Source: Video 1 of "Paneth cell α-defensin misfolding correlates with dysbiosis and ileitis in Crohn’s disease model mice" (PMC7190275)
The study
The authors examine Paneth cells, the small-intestinal epithelial cells that store antimicrobial peptides (α-defensins) in secretory granules, in SAMP1/YitFc mice, which develop spontaneous ileitis. They use tissue, feces and enteroids, which are three-dimensional cultures of small-intestinal epithelium that include Paneth cells.

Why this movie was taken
It belongs to the tests of granule secretion and cell survival in cultured Paneth cells. Crypts from the proximal half of the small intestine of 18–20-week SAMP1/YitFc mice were cultured for 3 days. The enteroid was exposed to a caspase-3/7 detection reagent (green, reports active caspase-3/7, a sign of cell death) and to 10 μM carbachol in the medium, used as a secretion stimulus. Single panel: grey transmitted-light (differential interference contrast) image with green overlaid, from a confocal microscope. The printed clock (h:mm:ss) runs from 0:00:00 to 0:02:15; the exact moment of carbachol addition is not stated. Scale bar 10 μm.

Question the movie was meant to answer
What happens to the granules of Paneth cells under carbachol, and do these cells show caspase-3/7 activity during the recording?

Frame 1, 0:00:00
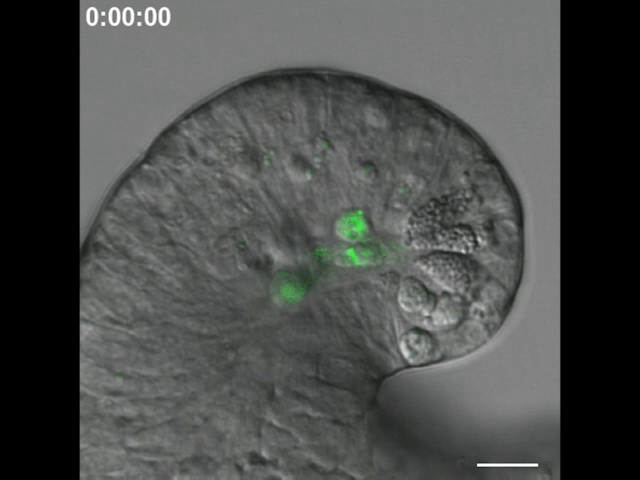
The enteroid has formed a crypt-like bud, a closed epithelial sheet whose basal side faces the medium and whose apical side faces an enclosed lumen. At its rounded tip, Paneth cells hold tightly packed refractile granules on the lumen-facing side, visible here without a label. These granules store α-defensins and other antimicrobial proteins. In Paneth cells generally, carbachol acts on muscarinic receptors and raises cytosolic calcium, so granules fuse with the apical membrane and empty into the lumen. The recording asks whether these cells, from ileitis-prone mice, discharge and whether they do so without activating executioner caspases.

At the clock's start the Paneth cells are still loaded: one large granule mass, perhaps belonging to more than one cell, sits beside a second, wedge-shaped one that narrows toward the lumen. Neither shows clear caspase-3/7 signal. Strong signal comes instead from rounded bodies and diffuse material along the central lumen, most likely dying cells or fragments already shed from the epithelium, with scattered specks in the bud wall. Because this death signal is present from the outset, it cannot be credited to anything seen later in the movie. Several smooth, rounded bodies next to the Paneth cells carry little signal; they could be rounded cells or engulfed remnants, and one image cannot decide.

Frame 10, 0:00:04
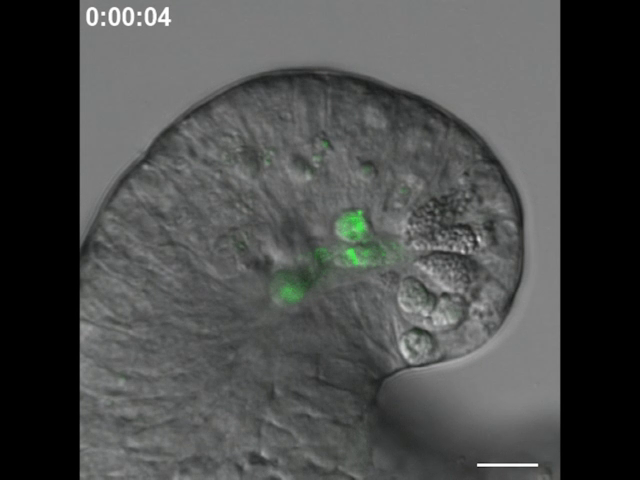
The Paneth cells hold their stores over these four seconds. Both the large granule mass and the wedge-shaped one keep their outlines and dense packing, with no visible loss of granules or swelling at the lumen-facing side. The movie cannot say whether carbachol has already reached the cells: the drug may not have been added yet, or receptor and calcium signalling, which this label-free contrast does not report, may be under way before any fusion.

Caspase-3/7 signal also stays where it was, in the luminal bodies and the specks in the bud wall, and the granule-filled cells remain without clear signal. That is weak evidence about their survival so far, because the reagent must be cleaved and its dye build up, which generally takes much longer than seconds. The interval is best read as a baseline of loaded Paneth cells beside older cell death.

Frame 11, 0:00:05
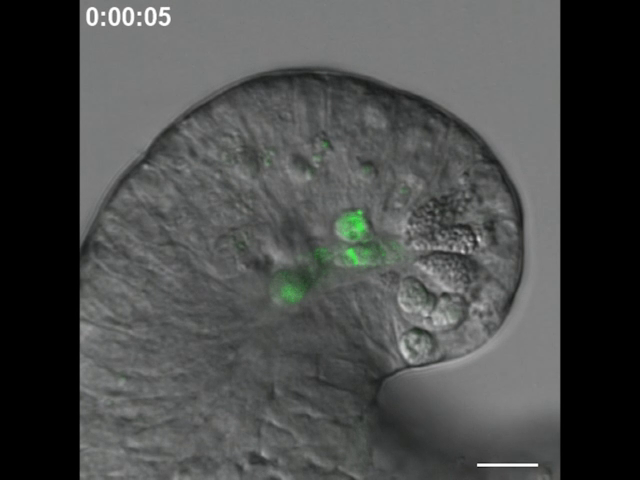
The Paneth cells do not visibly change over this second. Both granule masses stay fully packed up to their lumen-facing ends, and no granule group disappears, so any release is below what this view can show. A single fusion in so dense a store could still be missed, especially outside the focal plane. The cells are therefore either not yet stimulated or still in the steps between receptor binding and fusion, and the frames cannot separate these.

The large mass contains a compact, coarse-grained group of granules next to the wedge-shaped cell and a looser group beyond it, which fits the earlier suggestion that it belongs to more than one Paneth cell, though no membrane between them is clear. Caspase-3/7 signal remains in the luminal bodies and wall specks and has not appeared in the granule-filled cells.

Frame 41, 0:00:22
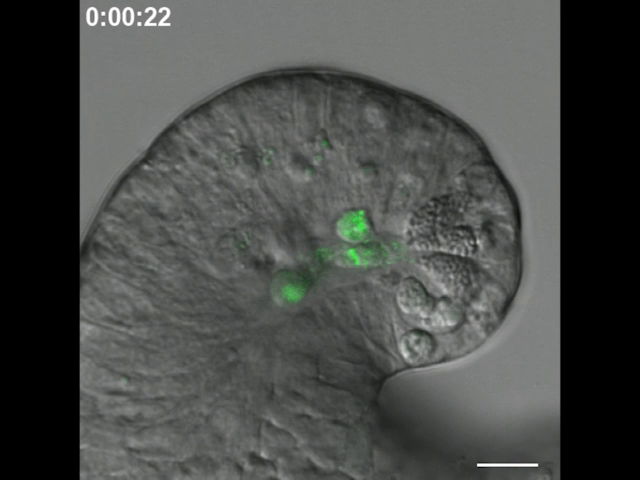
The epithelium at the bud tip begins to change shape, and the first Paneth cell granules probably discharge, although the stores stay almost full. The basal edge beside the large granule mass flattens and draws inward steadily, by about 0.45 µm by the end of these 17 seconds, and cell outlines near it become easier to see. The neck does not follow, so drift of the whole enteroid explains it poorly, though a small focus shift could account for the clearer outlines. Carbachol-driven calcium could probably produce such a change, by contracting actomyosin or by driving ion and water loss that shrinks cells, but neither calcium nor volume is measured here.

In the wedge-shaped store, the narrow lumen-facing tip changes abruptly about three times, near 0:00:08, 0:00:14 and 0:00:21. Each change affects a patch the size of one granule, is complete within about half a second and does not reverse. Single granules fusing and losing their dense contents would look like this, though membrane fusion itself is not shown and a granule could also slip out of focus. The large mass shows no such change. If this is a response to the drug, reshaping and the first releases overlap in time.

Caspase-3/7 signal stays with the luminal bodies and wall specks, and the granule-filled cells show none.

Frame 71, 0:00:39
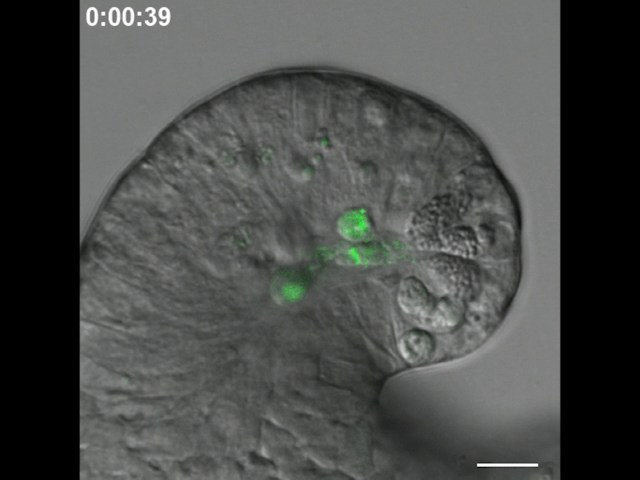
The Paneth cells release granules a few at a time from their lumen-facing ends while keeping most of their stores. About seven abrupt, granule-sized changes occur in these 17 seconds, shared between the tip of the wedge-shaped store and the lumen-facing corner of the large mass. At that corner one granule brightens near 0:00:26 and collapses about five seconds later, which would fit a granule that swells before it empties. The wedge-shaped tip becomes smoother and shorter as its granules go. Granules shifting in depth could contribute, but rounded bodies of similar contrast nearby show no such jumps.

The basal edge reaches its furthest inward point, about half a micrometre, near 0:00:30 and then starts to relax outward, so any contraction of the tip is transient. Cell borders sharpen further, including a boundary running from between the two granule stores to the basal surface, which supports their belonging to separate cells. Borders also become clearer among granule-free cells toward the bud's neck, so the change is wider than the Paneth cells. This fits a shared cholinergic effect on tension or cell volume, but it also makes a small focus shift more plausible than before.

Caspase-3/7 signal stays with the luminal bodies and wall specks, with none clearly appearing in the granule-filled cells.

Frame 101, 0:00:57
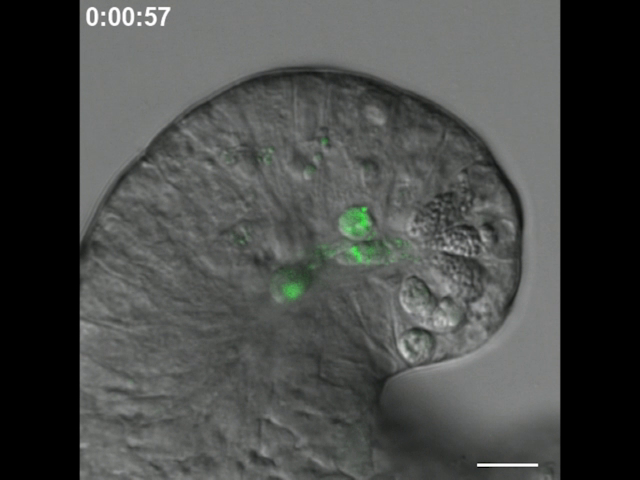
The Paneth cells go on releasing granules singly or in small groups, but they do not empty. About nine abrupt losses or changes of granule contrast occur, all on the lumen-facing side. Most are in the large mass, and the biggest is a patch of about 2 µm² in the wedge-shaped store near 0:00:52. In that cell the smoother zone at the lumen-facing end becomes more evident, while distinct granules remain packed deeper in the cell, toward its basal side, as expected if fusion at the apical membrane clears that end first. The stores also move basally by a few tenths of a micrometre, so part of their retreat is displacement with the tissue rather than loss. The large mass loosens at its edges but stays mostly full, and no contents can be followed into the lumen.

The basal edge beside the large mass relaxes outward by about a quarter of a micrometre, undoing much of the earlier inward draw, while the neck hardly moves. Neighbouring rounded bodies become better separated. This gradual change fits falling tension or fluid redistribution within the bud, though focus may contribute.

Caspase-3/7 signal stays in the luminal bodies and wall specks; the granule-filled cells show no clear gain, so their remodelling still has no detectable apoptotic signal.

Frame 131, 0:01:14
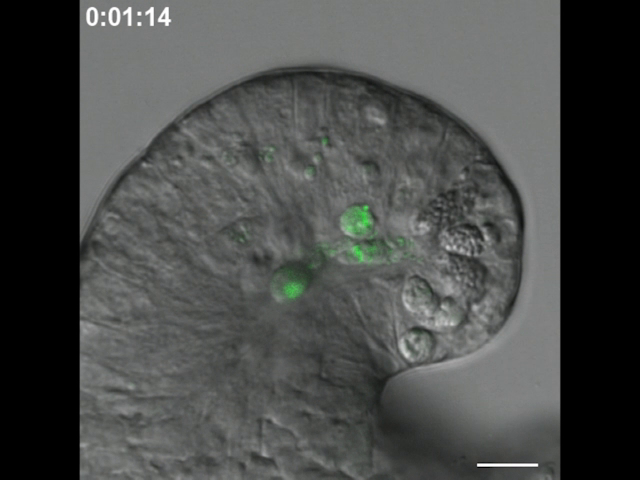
The Paneth cells now discharge faster, with about fourteen abrupt granule-sized changes in these 17 seconds, concentrated at their lumen-facing ends. Near 0:00:58 a patch of about 3 µm² at the tip of the looser store changes in a single step, and a smooth, rounded zone replaces the granules there and persists. The compact, coarse-grained store loses its tapered apical end and becomes a rounded cluster deeper in the cell, mostly within the first eight seconds or so, and the looser store pulls apart from it. The wedge-shaped store also shortens from its lumen-facing end, more gradually. Three separate stores are now evident, strengthening the case that the large mass spans two cells.

Compound fusion, in which granules fuse with others already open to the lumen, could probably clear an apical end this quickly and leave such a smooth zone. Granules moving basally or out of focus may contribute, but the neighbouring rounded bodies stay sharp, which makes focus alone a poor explanation. Many granules remain, so release is partial.

Caspase-3/7 signal stays in the luminal material and wall specks, though the luminal signal is dimming, perhaps from bleaching or a change of depth. The discharging cells show no clear gain, although the reagent may lag behind activation.

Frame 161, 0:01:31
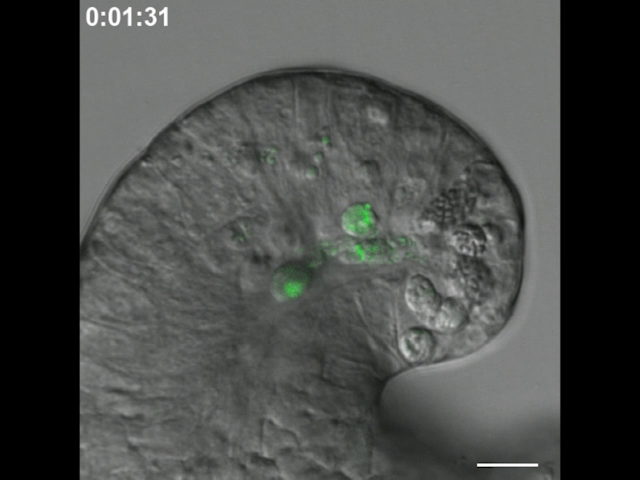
The Paneth cells continue to discharge step by step, with nearly twenty abrupt granule-sized changes in these 17 seconds. The compact store shortens by roughly 2 µm, in clear jumps near 0:01:24 and 0:01:31, as its lumen-facing edge recedes while its basal granules shift by only about 0.4 µm. That favours granule loss over a shift of the whole store, though tighter packing could contribute. The wedge-shaped store also narrows and its lumen-facing granules become sparse, while the loose store keeps many distinct granules. At the loose store's tip the faint outer rim of the smooth zone fades, but its bright core persists and becomes slightly larger. This would fit a fused compartment that has not yet emptied, with contents perhaps swelling as they hydrate.

Fusion probably spreads inward as each emptied granule exposes deeper ones to the lumen. The individual jumps fit one or a few granules fusing at a time, although neither membrane fusion nor exit into the lumen is shown directly. Adjacent rounded bodies shift slightly toward the basal side, so tissue movement still accompanies release.

Caspase-3/7 signal remains in the luminal material and wall specks, without clear gain in the granule-filled cells, so discharge continues without detected caspase activation.

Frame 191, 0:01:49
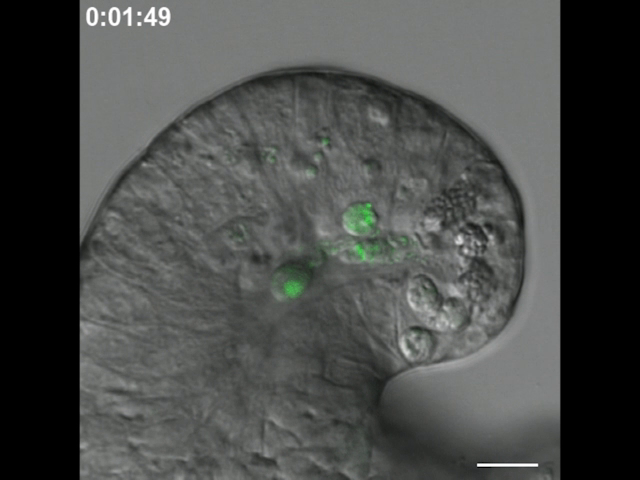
The Paneth cells keep discharging at more than one granule-sized step per second, and the compact store now forms the kind of smooth, refractile spot at its lumen-facing edge that its loose neighbour formed earlier. The spot appears over about one second near 0:01:37 and persists, while granules beside and behind it continue to be lost singly. Recurrence in a second cell makes it more likely to belong to release: probably a swollen or compound-fused granule whose contents are hydrating, though a granule brought into focus could look similar.

The wedge-shaped store loses more of its sparse lumen-facing granules, in steps spread over the first ten seconds or so, and rounds up toward the basal side, so loss and retraction probably combine. The loose store still holds many granules, and its smooth body persists and widens a little, so that compartment has not cleared. A short, dark edge also sharpens at the end of the luminal material nearest these cells. It could be secreted material or a deforming apical surface.

The discharging cells show no clear gain in caspase-3/7 signal, which stays in the luminal material and wall specks.

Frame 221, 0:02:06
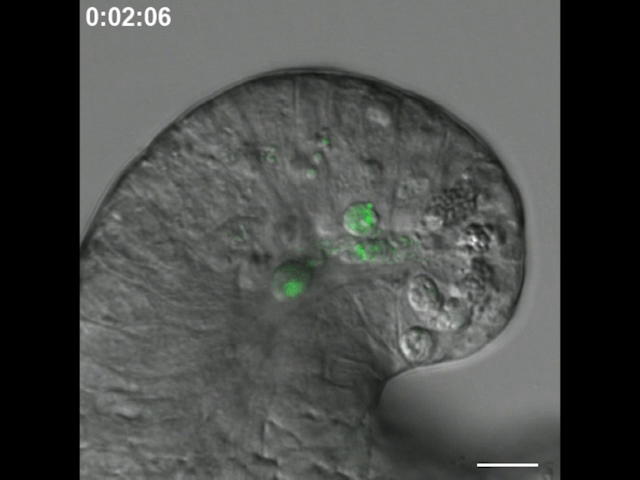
The Paneth cells keep emptying stepwise at about the same rate, and the compact store now loses the most. Its lumen-facing edge recedes again and its granule cluster becomes visibly smaller. A bright-centred granule at this edge persists for many seconds and then vanishes in a single step near 0:02:03, which fits a single release. The smooth, refractile spot beside it spreads into a brighter, irregular patch and, from about 0:01:57, extends toward the lumen as a streak. This probably reflects a fused compartment opening and its contents swelling as they hydrate, though the lumen-side exit is not resolved and a focus change could brighten the patch.

The loose store loses some granules beside its smooth body, which stays rounded, so this compartment drains slowly if at all. The wedge-shaped store becomes sparser and less distinct; release and movement out of focus could both contribute. All three cells still hold granules. The dark edge near the luminal material softens and curves but can still be made out.

Caspase-3/7 signal shows no clear gain in these cells, well over a minute after the first granule losses, which still cannot exclude later activation.

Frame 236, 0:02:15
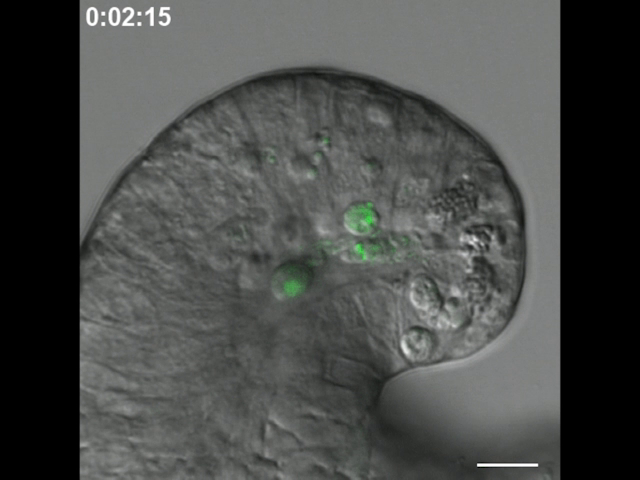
The Paneth cells are still discharging as the recording ends, with a dozen or so more granule-sized steps in these nine seconds and no sign of slowing. In the loose store, the smooth body at the apical tip dims but remains visible. An abrupt change beside it near 0:02:10 removes the small dark structure on its lumen side. The compartment may be starting to open or thin, yet it has not clearly emptied. Several granules behind it also go, though most remain. In the compact store, the refractile patch widens toward the lumen as distinct granules become fewer, which fits further fusion and swelling of the contents. The wedge-shaped store looks sharper at the end, but so do other structures, so a small change in image sharpness is likelier than refilling.

All three cells finish partly loaded and without clear caspase-3/7 signal, while the luminal bodies remain positive, though dimmer than at the start. Discharge under carbachol therefore proceeds without detected executioner caspase activity, but two minutes cannot exclude later death, and the movie alone lacks an unstimulated comparison.

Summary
Paneth cells store antimicrobial proteins in apical granules. In Paneth cells generally, carbachol acts through muscarinic receptors and calcium to make these granules fuse with the apical membrane and empty into the crypt lumen. Here the Paneth cells at the bud tip started loaded and changed little until about 0:00:05. From about 0:00:08, granule-sized patches at their lumen-facing ends changed abruptly and lastingly, each within about half a second. These steps probably are single or small-group granule releases. They rose from about three between 0:00:05 and 0:00:22 to more than one per second after 0:01:14. The basal edge beside the stores drew in by about 0.5 µm by 0:00:30 and relaxed again by about 0:01:00 to 0:01:30. Between 0:00:57 and 0:01:14 the large mass cleared from its lumen-facing side and separated into two stores. Together with the wedge-shaped store, these kept shrinking toward the basal side until 0:02:15. Smooth bodies at two apical ends probably were fused or swelling granules, although granule exit was not resolved. All three cells finished partly loaded. Caspase-3/7 signal marked luminal bodies and wall specks from the start, consistent with earlier death, and did not clearly appear in the discharging cells.

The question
The movie answers partly. Paneth cells under carbachol progressively lose granules from their lumen-facing side but do not empty: compare the packed stores at 0:00:00 with the smaller, separated ones at 0:01:49 and 0:02:15. Secretion is the best explanation, because the abrupt steps are almost confined to the stores, although basal movement of the tissue by one to two micrometres and focus shifts contribute to the retreat. The unstated addition time and lack of an unstimulated comparison limit attribution to the drug. In an earlier enteroid study, 10 μM carbachol released apical granules first and most granules within 10 minutes, whereas unstimulated cells lost about 1% of granule area in 30 minutes (PMC6389922). The granule-filled cells show no clear caspase-3/7 signal in any frame, while luminal bodies are positive, so the reagent can report here. The luminal signal itself fell by about 40% over the movie, perhaps through bleaching or focus, so a weak late gain could be missed. Delayed activation, or death without these caspases, cannot be excluded.

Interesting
1. The epithelium drew inward by 0:00:30 and then relaxed and bulged slightly outward, by 0.2 to 0.9 µm beyond its start, as discharge sped up. Carbachol may first raise tension or shrink cells, then fluid secretion may expand the tip. I am fairly sure of the movement, less of its cause. Calcium and membrane imaging, with atropine or a myosin inhibitor, would test this.

2. Granules were lost in discrete steps whose rate climbed for more than a minute, and two neighbouring Paneth cells formed smooth apical bodies at different times (by 0:01:14 and 0:01:49). The first was dimmer but still present at 0:02:15. This suggests granule-by-granule fusion that spreads inward, with some fused compartments slow to empty. I am fairly sure of the steps, but not that the smooth bodies are fused granules. An extracellular fluid-phase dye reaching the lumen, with membrane labelling, would show when they open.

3. Two caspase-positive luminal bodies drew apart by about 0.5 µm, and their outlines sharpened, between 0:00:57 and 0:01:49. Fluid secretion may be widening the lumen as granules discharge, perhaps helping flush shed cells. I am unsure, because focus also shifts. Three-dimensional lumen volume measurements with chloride-channel inhibition would test it.

